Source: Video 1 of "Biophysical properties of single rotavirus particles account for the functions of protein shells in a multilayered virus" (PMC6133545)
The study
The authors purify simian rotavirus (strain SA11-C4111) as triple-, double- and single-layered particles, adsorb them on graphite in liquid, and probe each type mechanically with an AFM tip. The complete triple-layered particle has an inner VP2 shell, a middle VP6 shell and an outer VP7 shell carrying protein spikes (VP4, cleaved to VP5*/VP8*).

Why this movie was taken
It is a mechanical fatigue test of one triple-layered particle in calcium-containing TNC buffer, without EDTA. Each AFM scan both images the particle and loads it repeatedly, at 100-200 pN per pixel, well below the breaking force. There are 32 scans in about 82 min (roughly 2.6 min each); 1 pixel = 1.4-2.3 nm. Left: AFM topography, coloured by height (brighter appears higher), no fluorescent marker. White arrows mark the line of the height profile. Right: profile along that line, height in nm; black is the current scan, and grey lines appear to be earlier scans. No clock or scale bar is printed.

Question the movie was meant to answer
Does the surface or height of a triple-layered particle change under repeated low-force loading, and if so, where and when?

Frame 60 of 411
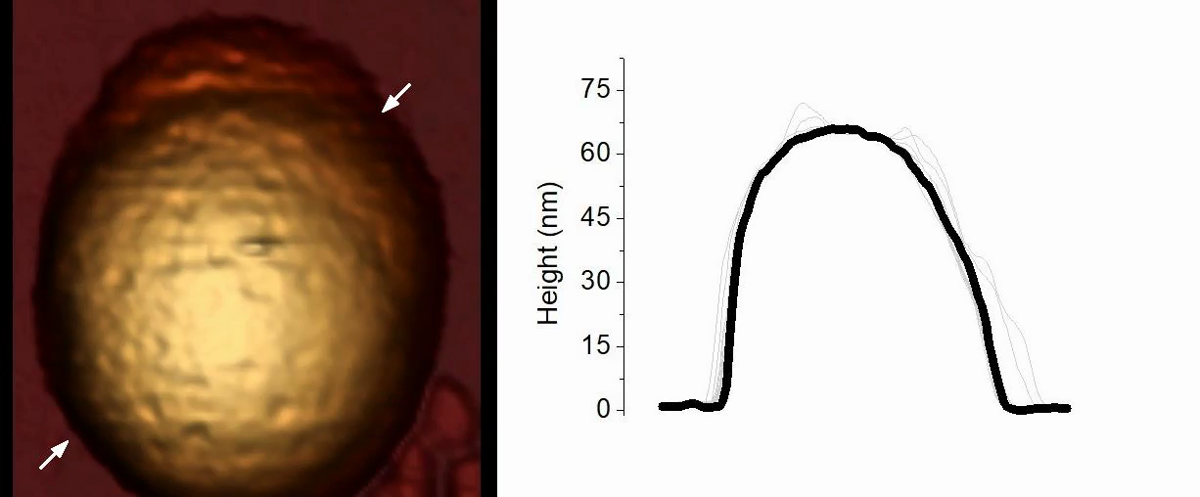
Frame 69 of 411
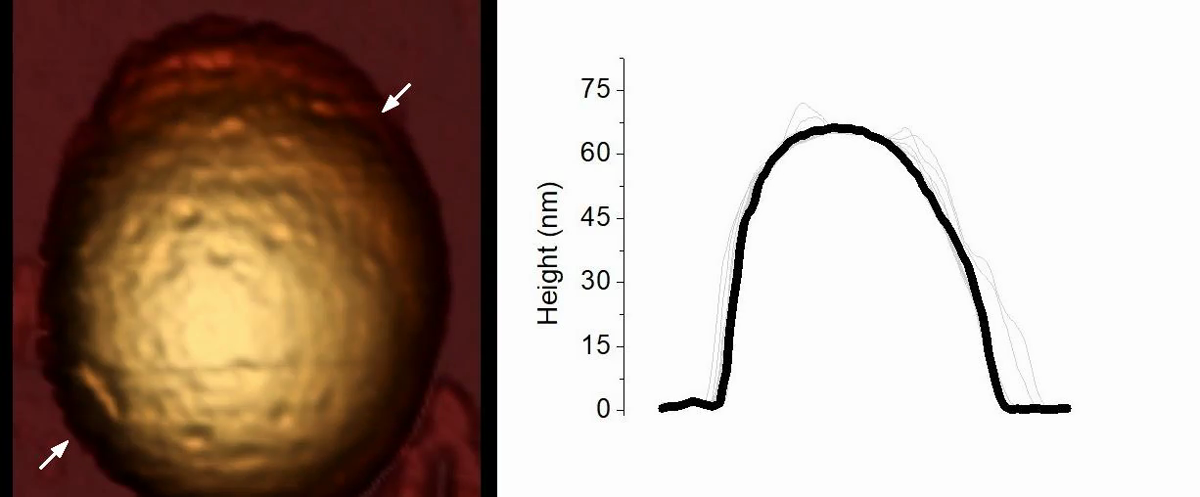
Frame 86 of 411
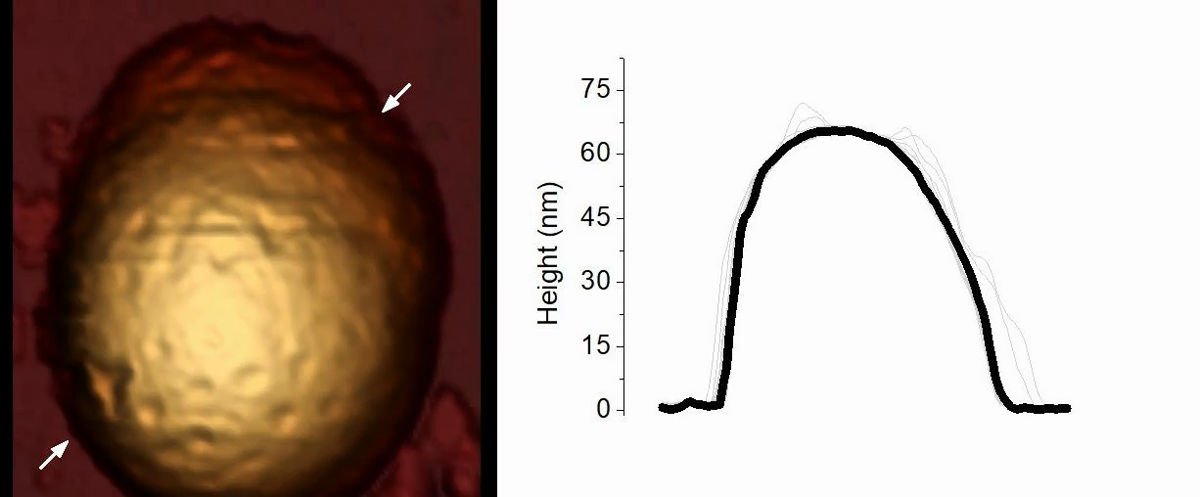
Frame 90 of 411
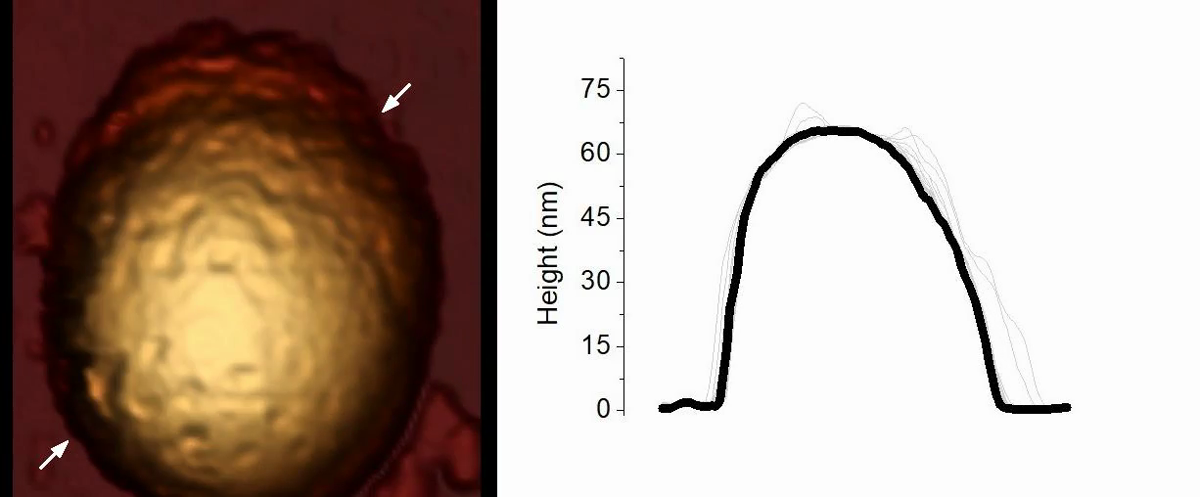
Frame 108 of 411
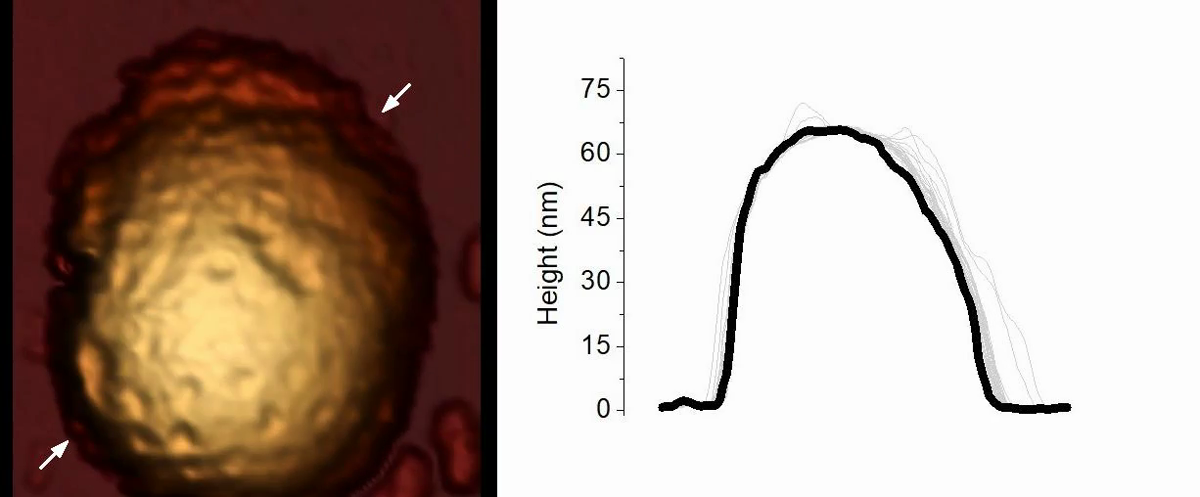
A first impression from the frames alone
The bent break may trace back to one dot-in-pit event, and the same motif reappears at its other end in the last scan. Seen: a small pit containing a raised spot appears beside the crest at frame 60. A short groove lies very close to that place from frame 65 to 96, a straight furrow runs there from frame 99, and the furrow becomes a bent break by frame 134. At frame 134 a new small pit with a raised lip appears at the furrow's lower end. Note 9 treated the first pit as probable tip catching, but in hindsight it could be the nucleation event: one lifted trimer or trimer group (VP7, or a VP4 base), about 25 min before the furrow straightened. If so, the sequence is lifted unit, dormant groove, then running crack. The latest pit would be the next lifted unit. The link between pit and groove is by eye, without drift correction.

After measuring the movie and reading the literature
The virus crack's supposed starting pit predates it
A crease that forms in the coat of one rotavirus particle after about an hour of gentle tapping runs through a spot where a small dotted pit flashed up earlier, but that spot was already dented in the two scans before the flash, so the flash was probably the scanning tip catching on an old dent, although a small change just after it keeps the other reading alive.

What could not be tested comes first. Trace and retrace are not available, so tip catching cannot be proven, and there is one pit, one furrow and one particle. The other triple-layered movies in calcium gave no clear spontaneous furrow to test (0 of 4 movies with the motif).

The question is whether the furrow that crosses the coat late in this fatigue test began with one event: a raised dot in a pit at frame 60, read as a lifted VP7 trimer or spike base.

The positional half holds. After drift correction (residual 0.5-0.7 px) the pit falls 3 px, about 1 nm, from the mean line of the later furrow; 6% of the crest is within 8 px of that line.

The timing does not fit. In 2 of 2 sharp scans before the event the spot is already a depression, 4-5 sd below random crest sites (picture). It is no deeper in scans 16-18 than before. The event scan has a dark bar one or two scan lines high, stretched along the fast axis and continuing as a streak. The last visible spike remnants vanish just before it. I read frame 60 as the tip catching on an existing dent; the cause is inferred.

One measurement speaks against me. After the event the dark zone reaches about one AFM pixel further toward the upper end (-15 and -10 before, -32 to -24 in scans 16-19). I did not test whether other dents shift as much. A small lasting change is therefore possible, and the nucleation reading keeps about 12%.

The furrow is real in this particle. Its middle stretch is the old dent, the upper part lengthens by about scans 20-23, and the lower half appears in scan 24 and is complete in scan 26. The plotted profile is 2.0-3.1 nm lower on its far side in 7 of 7 scans from 26 on, though two other profile measures did not separate these scans. The 'new' pit at the lower end in the last scan resembles a spot already there in scan 24.

What remains is a weaker claim: a dent present by scan 13 marked the later line of failure. Nine of eleven listed dents lie away from the furrow, and chance cannot be excluded.

The paper calls VP7 mostly intact and shows the furrow in Fig 5A #29 without comment. Defect-seeded cracking under fatigue is published for adenovirus penton vacancies, so even the surviving version would be a new case of a known kind.

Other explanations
(a) The existing dent is a weak spot that marks where the coat later gives way, the event incidental (about 20%; can be true together with the best explanation). For: the middle of the later path is dark from scan 13. Against: 1 particle, path chosen afterwards, shading not height; 9 of 11 listed crest dents lie more than 10 px from the furrow; the lower half appeared within one or two scans, not by steady growth.
(b) One VP7 trimer or VP4 base lifted at frame 60 and seeded the crack (about 12%). For: position; slight extension of the dark zone to the upper end after the event. Against: the dent precedes the event; no deepening; 9-11 scan intervals (about 23-28 min) before the furrow. No molecule can be identified at this resolution.
(c) The dent is a vacated spike socket (about 10%). The nearest spike seen in the first scans is about 50 px (15 nm) away by eye; unseen spikes cannot be excluded.
(d) The dent is an ordinary hole of the coat lattice (about 40%, an identity for the dent, not a rival to tip catching). Median nearest spacing of 11 listed dents is 47 px, about 14 nm, against about 12 nm expected for T=13 (my geometry). The detector forbids minima closer than about 10 px and finds only the stronger dents, so this is weak.
(e) Chance coincidence of dent and furrow: cannot be excluded with n = 1.

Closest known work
Nearest: PMC3595926 (opened, passages read), human adenovirus under AFM fatigue: a penton vacancy 'seeds a growing fracture'. Same: local defect before a crack, same kind of experiment. Differs: there the vacancies are lasting, sit at vertices and recur across particles; here one short event on one particle, with a dent already present. What is left as new: only the unproven possibility, n = 1, that an existing dent in a rotavirus VP7 coat marked the later furrow.
PMC6133545 (source, opened): cracks in a TLP after deliberate indentation (Fig 6); VP7 loss under EDTA (Fig 5B).
PMC13031453 (opened, passages): review; fatigue rifts in tobacco mosaic virus that develop over time.
PMC13330545 (opened, passages): review; lists rotavirus as susceptible to fatigue.
PMC10081844 (title and opening only): adenovirus lacking protein V releases pentons more readily under fatigue.
None of the searches returned a paper on a pit-seeded furrow in the rotavirus coat.

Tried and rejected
Registering scans 3-12 to scan 13 (NCC 0.13-0.47): too weak to date the dent earlier. Direct registration of scans 31-32 to scan 15 failed (NCC 0.26 and 0.19); chained pairs were used, so distances there are less secure. Pit depth from the profile: the line misses the pit by about 2 nm. Pit depth or dot height from colour: the rendering is shaded, so darkness mixes slope and height. Maximum slope and chord dip on the profile did not separate furrow scans. The pit list in a check crashed and was rerun in a check. My first draft said the event left no lasting change; rereading a check shows a small shift toward the upper end, so that claim is narrowed to 'no deepening'.

